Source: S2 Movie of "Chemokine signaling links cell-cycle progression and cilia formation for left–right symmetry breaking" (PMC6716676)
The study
The authors ask whether the chemokine receptor Cxcr4a has a role in left-right patterning of the zebrafish embryo. They examine Kupffer's vesicle (KV), a transient, fluid-filled, ciliated organ that forms from the dorsal forerunner cells and whose motile cilia can move the fluid inside it.

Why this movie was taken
It is the mutant half of a pair of bead-tracking recordings; the other movie shows a wild-type embryo. This embryo is a cxcr4a um20 mutant (a 5-amino-acid deletion in the receptor) carrying Tg(sox17:GFP), which labels dorsal forerunner cells and KV cells green. Red fluorescent beads, 1 µm in diameter, were injected into KV at the 6-somite stage as tracers of fluid movement. The embryo was embedded in low-melting agarose and imaged live on a confocal microscope at the 10-somite stage. Single panel: green and red fluorescence over a grey transmitted-light-type image. Dorsal view, anterior to the top. 100 frames; frame interval and scale are not given, and no clock or scale bar is visible in the frames supplied.

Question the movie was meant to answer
How, if at all, do the beads inside KV move in a cxcr4a mutant embryo?

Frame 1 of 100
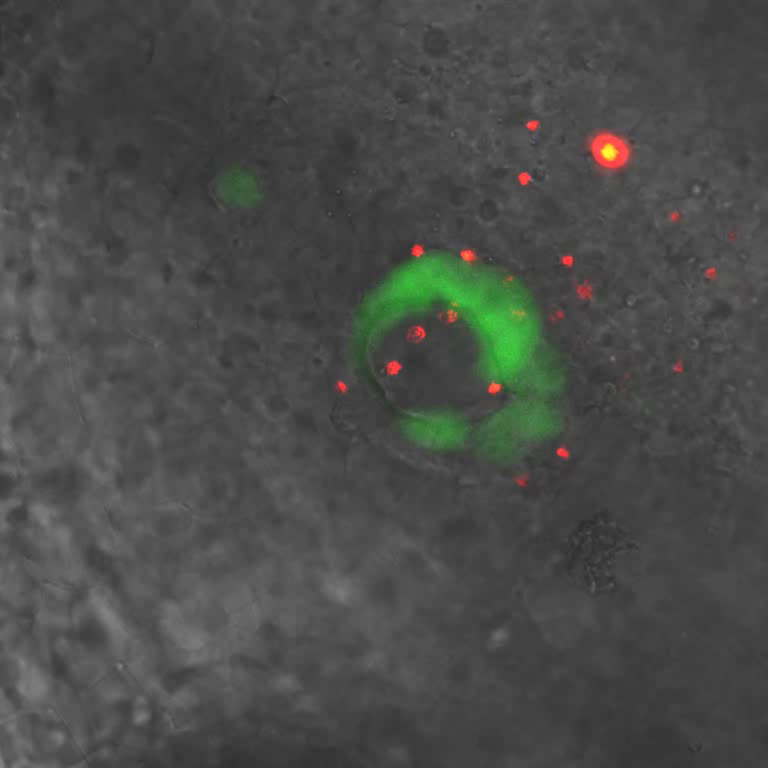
Kupffer's vesicle is the zebrafish left-right organizer: dorsal forerunner cells gather into an epithelium around a fluid-filled lumen, and each lining cell typically extends a single cilium into it. In wild-type embryos, tilted, rotating cilia, packed more densely at the anterior, drive a counterclockwise flow seen from the dorsal side (PMC4980428). That flow leads to lower dand5 on the left (PMC10361723), so Nodal signalling becomes left-sided. The beads have no motility of their own, so their paths test whether cilia in this cxcr4a mutant still generate directed flow. Too few, too short or immotile cilia could each weaken it, and beads alone cannot separate these.

This mutant has built a vesicle with an open, rounded lumen, so losing normal Cxcr4a function has not blocked lumen formation here. sox17:GFP-positive cells form a thick anterior and right-hand arc with weaker posterior patches; the uneven signal may partly reflect focal plane. About four beads or small clusters lie within the lumen outline. Three are spread along its anterior and left side, the most anterior just right of the midline and almost touching the lining, and one lies at the right-posterior margin. Beads in the surrounding tissue should serve as stationary references. A single frame cannot show flow, and the ring-like look of some lumenal beads could be defocus or movement during scanning.

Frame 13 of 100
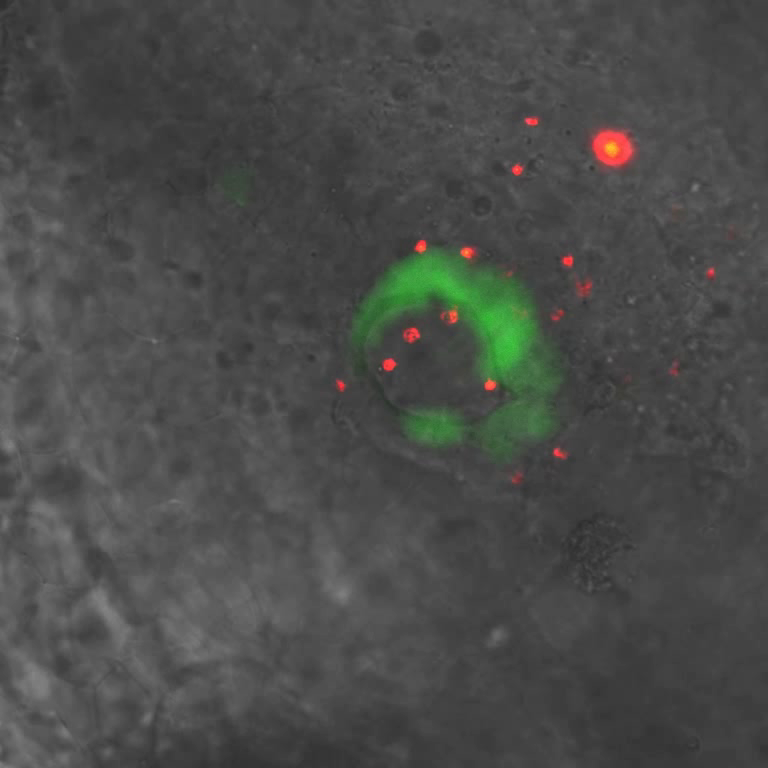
Directed flow is not carrying the beads around this mutant vesicle. The three anterior and left beads and the one at the right-posterior margin keep their order and move only slightly, with no shared counterclockwise path. Beads in the surrounding tissue shift by a similar amount, so most of this displacement probably comes from slow tissue movement or embryo drift rather than fluid transport.

The two more anterior lumenal beads keep a mottled outline that changes between frames while they stay in place. This could be local jostling by Brownian motion or by cilia that beat without producing net flow, though defocus can look similar. Weak or absent ciliary drive fits, but beads stuck to the lining would also stay put. The most anterior and right-posterior beads sit at the lumen's edge; the middle one lies about two bead widths inside it, so it could be held only by the roof or floor, above or below this plane.

The vesicle keeps its size, while its sox17:GFP signal dims by roughly a sixth. The isolated sox17:GFP-positive cell anterior-left of it, probably endodermal, fades about fivefold, more likely by leaving the focal plane than by losing expression.

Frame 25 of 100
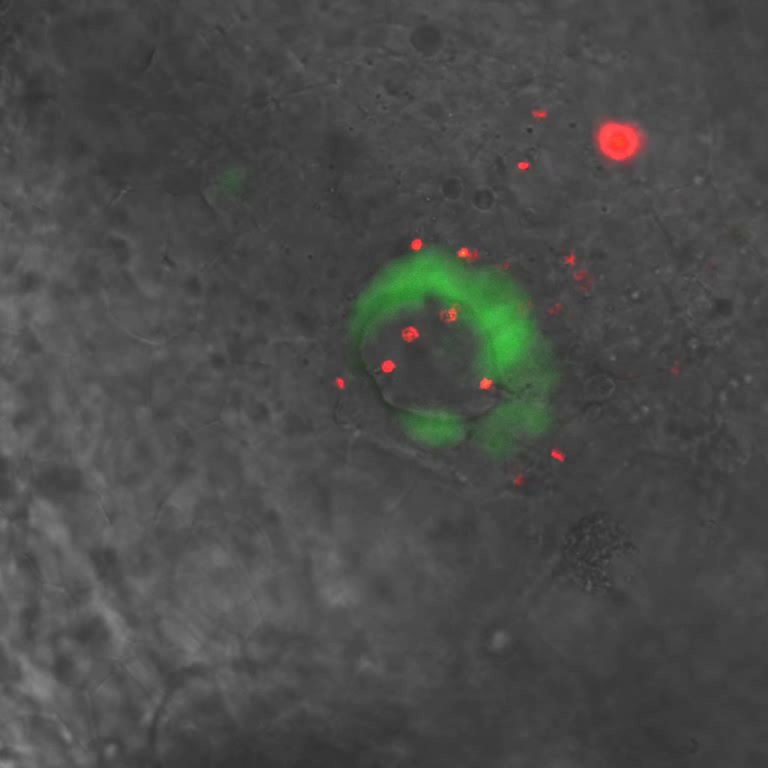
The mutant vesicle still shows no directed fluid transport. The three anterior and left beads stay almost exactly in place. The right-posterior bead shifts slightly inward, in the same direction as the adjacent sox17:GFP-positive wall but about twice as far, so it may be loosely held at the lining rather than fixed to it. Steady circulation should move free beads along a shared arc, but adherent beads would not report it, so weak flow remains possible.

The surrounding tissue moves more than the lumenal beads. Beads anterior-right of the vesicle creep steadily away from it while those at its anterior edge shift slightly left, so uniform embryo drift alone does not explain the motion. Slow tissue deformation, perhaps from body-axis extension, is plausible, with some focal drift.

Mottled, broken outlines also occur in beads embedded outside the vesicle, which weakens my earlier suggestion of ciliary jostling; defocus is the simpler explanation. The lumen stays open and similar in size, so the absence of transport is not explained by collapse.

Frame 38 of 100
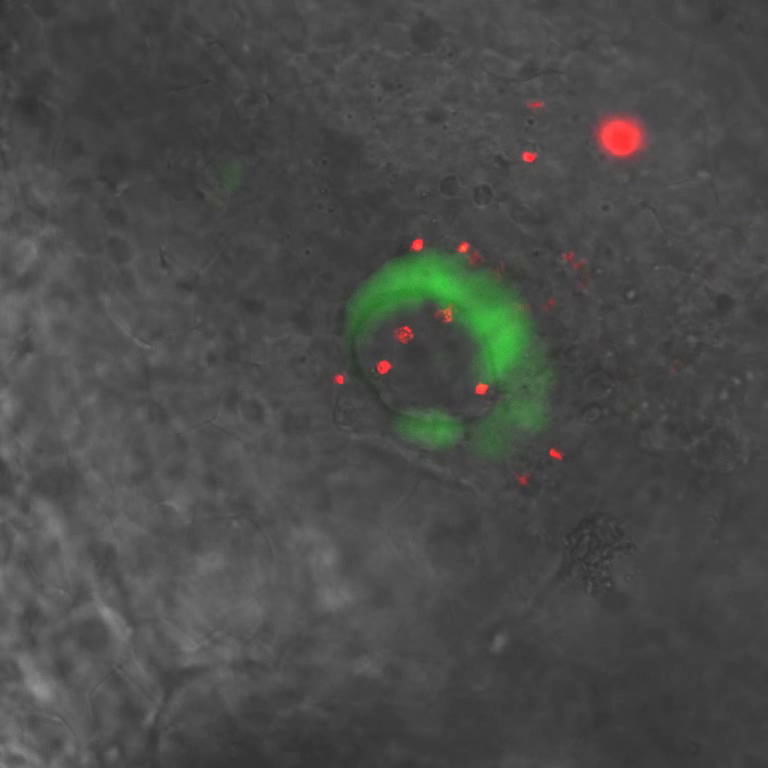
The mutant vesicle's fluid still carries no bead along a directed path. The three anterior and left beads shift leftward by only about a third of a bead width, keeping their order and nearly their spacing, and the left wall and posterior sox17:GFP patch shift the same way. The beads therefore seem to ride with the vesicle, as expected if they adhere to its lining or sit in almost still fluid.

The right-posterior bead shares this leftward shift and also creeps slightly posteriorly, opposite to the anterior movement that normal counterclockwise flow would give on the right side. Its slow, small displacement looks more like local wall movement than reversed flow.

The two beads anterior-right of the vesicle continue to move anteriorly, while beads beside its left and posterior-right margins barely move. This supports uneven tissue deformation, probably linked to axis extension, though focal drift may contribute. The lumen remains open, so weak or absent ciliary drive stays plausible, but the beads cannot identify its cause.

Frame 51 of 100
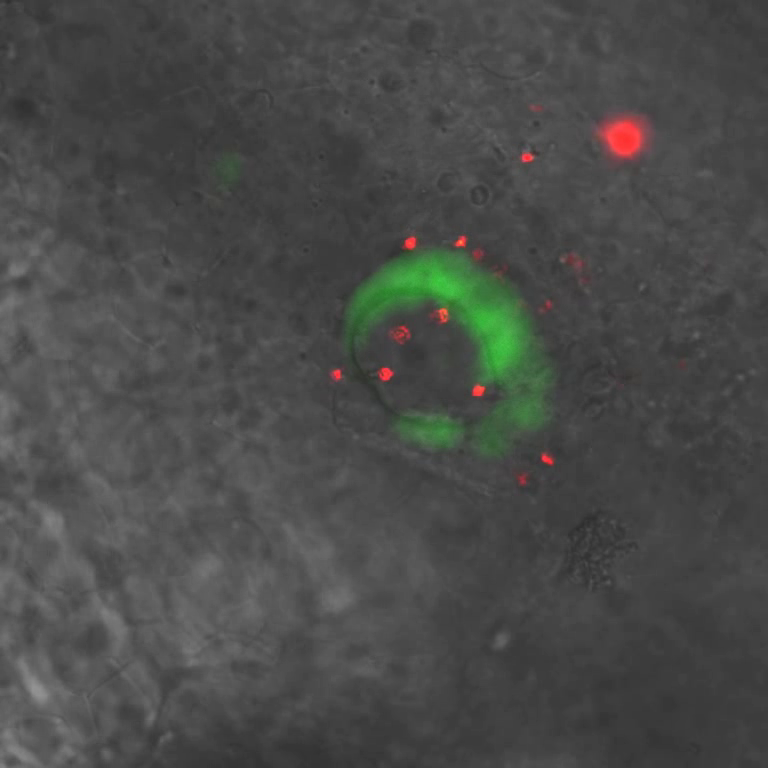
The mutant vesicle still shows no circulating transport, but one lumenal bead now moves relative to its neighbours. The most posterior of the three anterior-left beads creeps posteriorly by about half its own width, while the bead just outside the left wall shifts slightly anteriorly, so whole-vesicle drift does not explain it.

Posterior movement on the left is the normal counterclockwise direction, and the other two beads edge left as that flow would predict. The right-posterior bead, however, also edges left instead of anteriorly, and beads outside the vesicle move just as far. A feeble residual flow is therefore possible, but local lining movement or slow diffusion of a loosely held bead fits equally well. My earlier view that all three simply ride with the vesicle was too strong.

The anterior-right tissue beads have stopped advancing, which weakens axis extension as the explanation for the earlier drift. The lumen and sox17:GFP-positive wall are essentially unchanged.

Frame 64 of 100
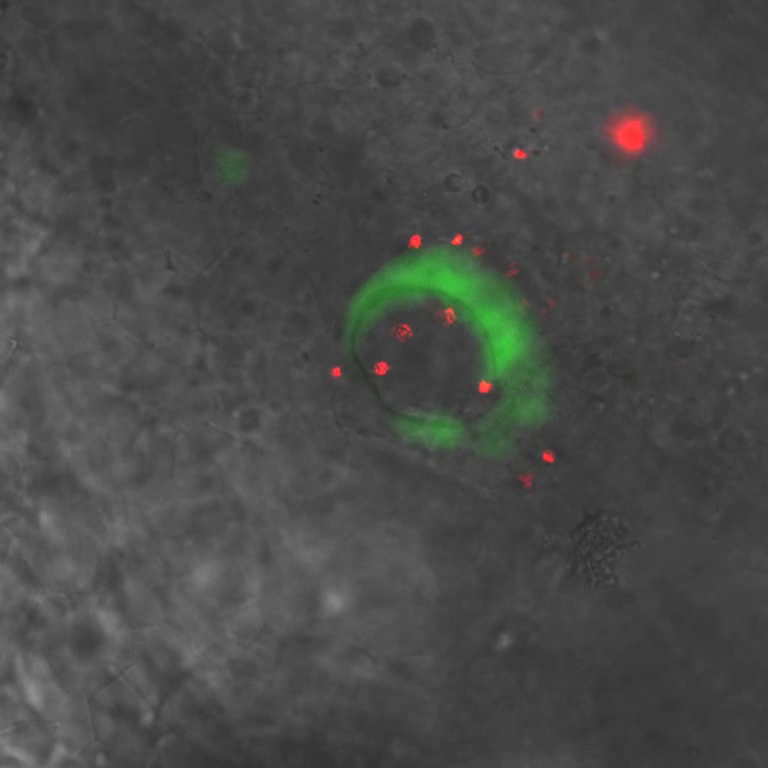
The mutant vesicle's fluid still drives no shared circulation, and the small lumenal movements now reverse. The left-side bead, which had crept posteriorly, moves back anteriorly by about a third of its width, while the other two anterior and left beads edge right. All three now run against the normal counterclockwise direction. The right-posterior bead returns toward the right wall with a slight anterior component, so the four beads do not share a clockwise path either.

This weakens the feeble residual flow I allowed earlier, because persistent ciliary drive should keep pushing one way. Loosely tethered beads or slow wandering in nearly still fluid fit better, with shifting tissue contributing: the sox17:GFP-positive wall also edges right, and the two beads at the vesicle's anterior edge converge, so the cells around it may still be rearranging locally.

The isolated sox17:GFP-positive cell roughly doubles in brightness, supporting focal drift over lost expression. The lumen remains open, and since the start its outline has widened by about a tenth, mainly at the anterior. That could be slow inflation or a shift of the focal plane to a wider level. Weak or absent ciliary drive remains plausible, but its cause is unresolved.

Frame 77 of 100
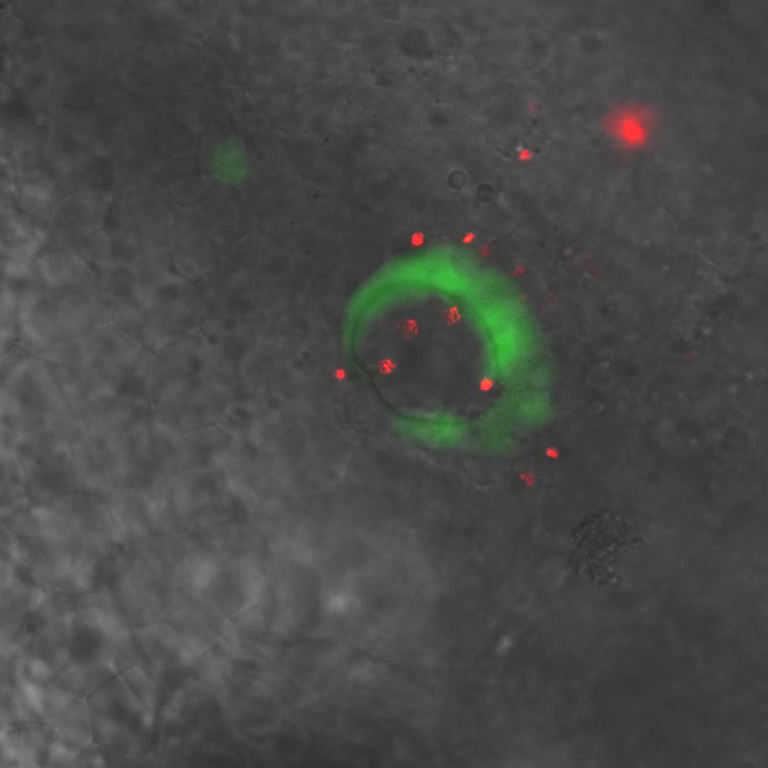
The mutant vesicle still generates no detectable circulation; the lumenal beads mostly share a slow shift with the surrounding tissue. The three anterior-left beads edge right, the middle one also slightly anteriorly, by about half a bead width or less. The bead outside the left wall and one anterior-right of the vesicle move right by a similar amount, so fluid flow is not needed to explain this. The right-posterior bead barely moves, with a hint of anterior displacement. That is the normal counterclockwise direction, but the left-side beads do not move posteriorly to match.

The largest sideways step belongs to a bead outside the anterior wall, which moves away from its neighbour and reverses their earlier convergence. That convergence was therefore weaker evidence of sustained cell rearrangement than I suggested; small back-and-forth tissue or focal shifts are likelier. The sox17:GFP-positive wall and open lumen persist. Nearly still fluid or adherent beads both remain possible, and absent flow would not by itself reveal the ciliary defect.

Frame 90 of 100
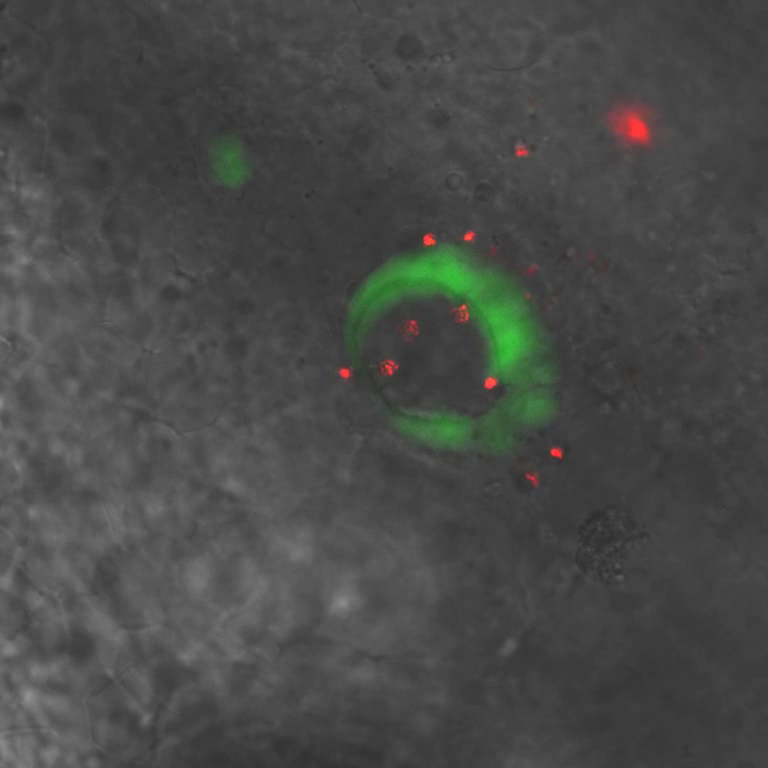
The mutant vesicle still produces no directed circulation, although the lumenal beads no longer all move together. The left wall, the right-posterior bead and the tissue beads behind the vesicle share a slight rightward shift, probably embryo drift. The most anterior lumenal bead moves about twice as far right, while its nearest neighbour stays in place. The gap between them widens mostly in a short step between frames 81 and 85.

At the anterior side, normal counterclockwise flow would carry a bead left. The anterior bead has now edged right in three successive intervals, but its neighbours do not follow a matching clockwise path. It stays within about one bead width of the lining, and the anterior-right lining behind it moves outward in this interval, so attachment to shifting lining is likelier than reversed circulation. A bead outside the anterior wall moves right at least as far, with no lumenal flow to carry it.

The isolated sox17:GFP-positive cell brightens again, consistent with focal drift. Weak or absent ciliary drive remains plausible, but adherent beads cannot be excluded.

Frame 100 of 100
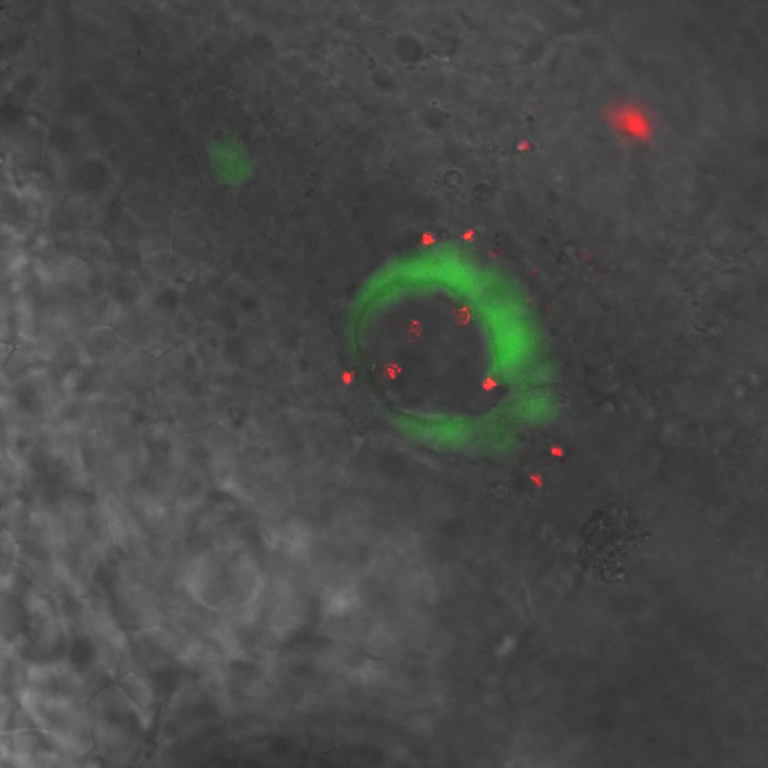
The mutant vesicle reaches the end of the recording without carrying any bead around its lumen. The bead on the left side moves slightly posteriorly, the normal counterclockwise direction, but the bead outside the left wall moves posteriorly at least as far, and the wall itself edges right. Local tissue movement is therefore enough to explain it. The right-posterior bead barely moves and shows no matching anterior step, and the gap between the two anterior lumenal beads stops widening.

Tissue beads anterior-right of the vesicle move anteriorly again, so slow stretching linked to axis extension is possible once more, though focal drift could contribute.

All four lumenal beads finish within about one bead width of where they began, while the lumen stays open and its outline is about a sixth larger than at the start. In the companion wild-type recording, lumenal beads change place between successive frames, while many beads in or beside the lining stay put. Absent or severely weakened ciliary flow therefore fits this cxcr4a mutant, but the lumenal beads also jitter no more than beads embedded in tissue, so adhesion is a serious alternative. Cilia still beat at several sites in another cxcr4a mutant vesicle, so complete immotility is not a general explanation. Bead paths cannot tell whether cilia are too few or too short, nor show the effect on left-right patterning.

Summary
Kupffer's vesicle is the zebrafish left-right organizer. In wild-type embryos, motile cilia on its lining cells drive counterclockwise fluid flow, which leads to lower dand5 on the left so that Nodal signalling becomes left-sided. In this cxcr4a mutant, sox17:GFP-positive cells border an open lumen from frame 1 to frame 100, so the vesicle had formed and it persists; its outline slowly widens by about a sixth. The passive beads in its fluid never circulate. Up to frame 38, the four lumenal beads keep their order and make only small shifts, largely shared with the vesicle. By frame 51 the left-side bead creeps posteriorly, but it moves back by frame 64. The most anterior bead edges right from frame 51 to frame 90, about twice as far as its nearest neighbour, while staying close to the lining. At frame 100 all four lie within about one bead width of their starting places. Tissue anterior-right of the vesicle moves farther than they do. Weak or absent ciliary drive fits, but adhesion to the lining would also hold the beads still.

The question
The beads in this mutant vesicle show no directed circulation: they stay nearly in place, with small, partly reversing shifts. Frames 1, 25, 51, 77 and 100 show this, and the reversal between frames 51 and 64 argues against steady slow flow. The companion wild-type recording is a clear contrast: many lumenal beads there appear in new places from one frame to the next, while beads in or beside the lining stay put. That control cuts both ways, because attached beads stay still even when fluid moves. The movie therefore answers clearly how these beads move, but only partly whether the fluid is still. There are just four beads or clusters, the frame interval is unknown, and each genotype is shown by one embryo. A separate recording of another cxcr4a mutant shows cilia beating at several places around the vesicle, at fewer visible sites than in the wild-type one, so complete immotility is not a general explanation. The bead movie cannot show whether cilia are too few or too short, or whether left-right patterning fails.

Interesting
1. The isolated sox17:GFP-positive cell and the tissue beads anterior-right of the vesicle move anteriorly by about one and a half to two bead widths between frames 1 and 100, while the vesicle as a whole barely shifts. The axis may be stretching away from it. I am moderately confident of the movement, less of its cause. Tracking labelled nuclei in 3D, in mutant and wild type, would test this.

2. The lumenal beads jitter from frame to frame no more than beads embedded in tissue. If frames are seconds apart, as the slow tissue movement suggests, free micrometre-sized beads should diffuse noticeably even without flow. They may be stuck to cilia or to the lining, including the roof or floor, or sit in viscous fluid. My confidence in attachment is moderate. Fast imaging of beads at the lumen centre, with cilia labelled, would separate these.

3. The lumen outline widens steadily, mostly at its anterior side, and the posterior sox17:GFP patches, separate at frame 1, form a more continuous arc by frame 100. The lumen might be inflating and its cells rearranging, but the lumenal beads blur and the isolated cell brightens over the same period, so a shift to a wider focal plane is at least as likely. Confidence in growth is low. Time-lapse z-stacks with a membrane marker would decide.

